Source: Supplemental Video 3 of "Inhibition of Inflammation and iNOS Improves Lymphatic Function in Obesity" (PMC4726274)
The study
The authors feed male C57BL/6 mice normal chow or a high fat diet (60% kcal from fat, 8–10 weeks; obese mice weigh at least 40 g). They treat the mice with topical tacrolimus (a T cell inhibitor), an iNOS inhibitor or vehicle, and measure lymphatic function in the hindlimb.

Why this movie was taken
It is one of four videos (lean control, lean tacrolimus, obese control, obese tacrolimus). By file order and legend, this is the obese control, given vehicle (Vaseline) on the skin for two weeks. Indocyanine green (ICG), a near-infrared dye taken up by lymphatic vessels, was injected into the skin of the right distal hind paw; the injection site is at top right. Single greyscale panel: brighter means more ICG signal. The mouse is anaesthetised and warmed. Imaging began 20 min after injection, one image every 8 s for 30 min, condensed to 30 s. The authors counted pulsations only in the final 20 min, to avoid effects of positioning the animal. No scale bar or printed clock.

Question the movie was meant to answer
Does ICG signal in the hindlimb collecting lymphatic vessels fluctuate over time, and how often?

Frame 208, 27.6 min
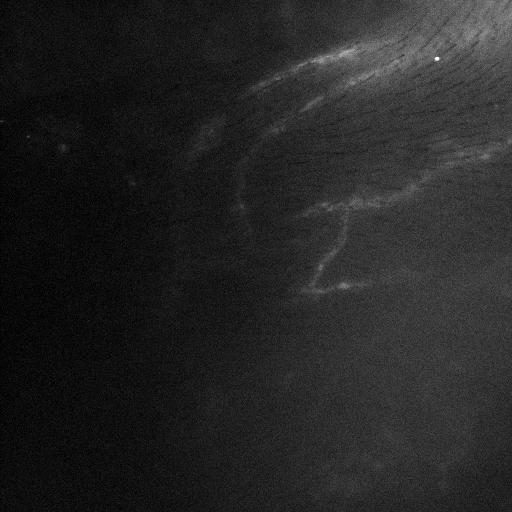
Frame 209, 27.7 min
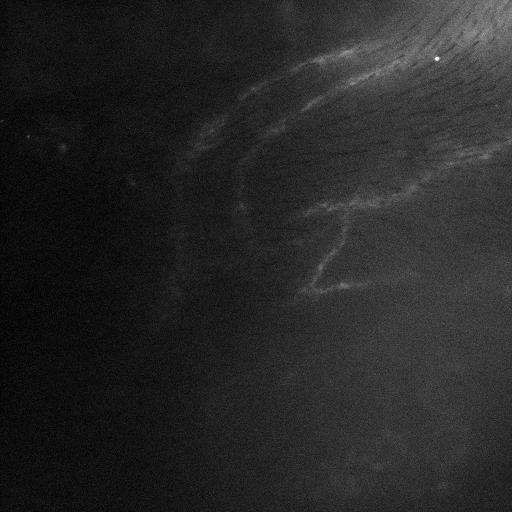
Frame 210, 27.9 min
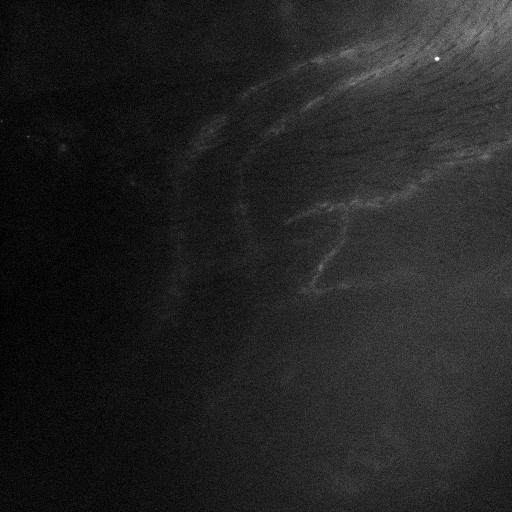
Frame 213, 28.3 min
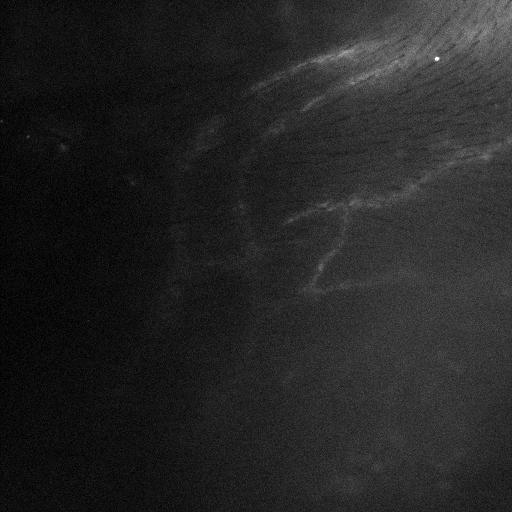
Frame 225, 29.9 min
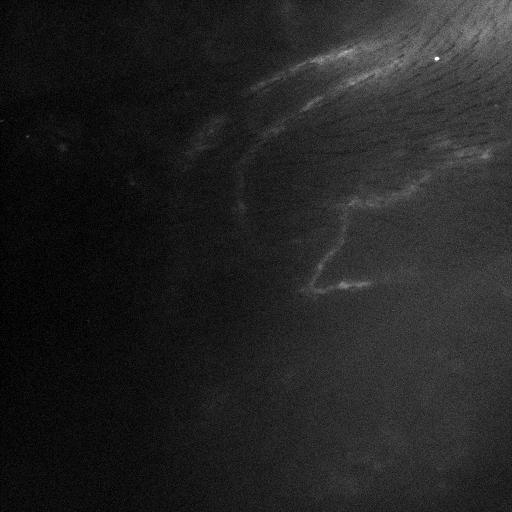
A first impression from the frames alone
Several distal tracts dim together while the side-branch strand lights up, suggesting a shared outflow that contracts or closes as a unit. Frames: at 24.8, 27.6 and 29.9 min the fainter collector's segment is partly or nearly empty, the neighbouring collector's curve stops short of its usual far end, and the outer distant tract is faint or lost, while the strand is lit. At 24.0, 25.6, 27.3 and 28.3 min these far ends are visible and the strand is weak. The far ends of the curve and of the fainter segment lie close together and point toward each other. Inference: the vessels may converge on one draining segment. Its contraction or temporary closure, or local muscle pressure on the area, could empty the distal tracts and send lymph into the strand. This would explain strand pulses that do not follow one segment's beat (26.1 and 28.8 min). The coupling is spatial and crosses vessels, which independent lymphangion beats would not predict.

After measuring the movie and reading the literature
Joined lymph vessels empty as side branch fills
In one obese mouse's leg, the far end of one lymph vessel and the outflow it shares with a side branch went dark together at six moments in the last eight minutes, and the side branch lit up at the same moments; why it fills is not settled.

First, what could not be tested. Deciding whether lymph runs backwards into the strand needs faster imaging, vessel diameter or pressure, and proof that the lumens join. None is available from one image per 8 s. The other movies do not repeat the event pattern (0 of 5), and S6 and S8 were not opened.

What is seen is a network event. After drift correction, the far end of the neighbouring collector's curve lost signal in 6 of 6 main strand peaks between frames 169 and 225, and so did the lower outflow. The link from the strand's vertex and the cross-link also fell in 6 of 6, some falls being within noise. The curve end and the lower outflow also fall without background subtraction, and control lines stay flat. Average and correlation maps show these parts meeting near (255,320), so a shared outflow is visibly plausible.

The first reader's list was too wide. The segment beyond the branch dims in 4 of 6 events. The outer tract also dims clearly in 4 of 6, but brightens at 197 and follows the strand poorly over time. A seventh strand peak, at 180, has no matching dip. At 208 there is a small shift and a brightness rise, and at 225 the haze around the vessels falls too.

The simplest account is a phasic contraction that empties a joined segment. This is inference, as is the idea that lymph is held or pushed back into the strand. The upstream curve brightens after subtraction but not reliably without it. The strand also tends to light with boluses in the outer collector, so a wider common drive is possible. Muscle compression without lateral shift is not excluded.

The late onset is the most unusual part. Fourteen outflow dips were found. The six from frame 169 on coincide with clear strand filling; the eight earlier ones show little or none, though a faint response at 28 passed threshold. The change coincides with more dye in the neighbouring collector. Better visibility of dye, rather than higher load, could explain that.

Opposite-sign changes in different vessels also occur in lean S1, lean tacrolimus S2 and obese tacrolimus S4, so nothing here can be tied to obesity.

The paper's ICG panels, Figs 4e,f and 8e,f, give single traces and frequencies; the text and supplement passages read do not report cross-vessel timing. Coordinated contraction in branching lymphatics is known, and popliteal valves did not leak in western-diet obesity. This is one animal's example of a known kind of behaviour.

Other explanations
(1) Downstream closure or raised outflow pressure alone: should fill, not empty, the part above the block; about 0.1 as sole cause. (2) Local muscle compression: displacement at five events is small (network window at most 0.21 px, non-event 95th percentile 0.18), but 208 exceeds the percentile in 3 of 5 windows, 225 was not tested, and compression without shift cannot be seen; 0.15. (3) Antegrade filling of the strand from another tributary, as dye arrives late: the right-hand part of the strand stays flat (+0.2), which argues against it, but direction is unresolved; 0.35 for the strand. (4) Independent beats coinciding: 6 of 6 dips of the curve end argue against it, but the link to outer-collector boluses leaves room for wider common drive; 0.07. (5) Imaging artefact: controls flat and unsubtracted dips agree; 0.03.

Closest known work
Nearest, opened in passages: PMC4742072 (network model), which cites in situ work by Zawieja et al. on contractions propagating in branching vessels and coordination of adjacent lymphangions more than 80% of the time. Same: coordinated contraction across branches. Differs: rat mesentery and model. Left as new: one mouse hindlimb example in which a side strand starts filling in step with emptying of the joined outflow, only late in the recording. PMC12148206 (opened, passages): waves conduct at about 10 mm/s; raised outflow pressure favours retrograde conduction; rat mesenteric unbranched segments ex vivo. PMC12714131 (opened, passages): pressures consistent with rapid transmission through mouse collector networks. PMC8931217 (opened, passages): western-diet obesity gives valve back-leak in mesenteric, not popliteal, lymphatics; this counts against an obesity-valve-failure reading. PMC5935665 (opened, passages): collecting systems and connections in the mouse hindlimb; no beat timing seen. PMC3744037 (opened, abstract passage only): parallel collectors in rat tail. PMC3979858 not opened (search text only): NIR imaging of collectors in high-fat-fed mice. The original Zawieja paper was not opened.

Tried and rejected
Rejected as main cause: repeated frames, whole-field brightness (correlation with tracts -0.17 to 0.17), flank-subtraction error, lateral movement, with the exceptions at 208 and 225 stated. Rejected: common dimming of every named tract. Withdrawn from the first draft: growth of the lit length as support for retrograde filling (fixed threshold), and the statement that S1 and S4 show nothing comparable. Not established: which region Fig. 4e plots. Uninformative: S2 dip-triggered averages (2 dips) and S7 components (movement).

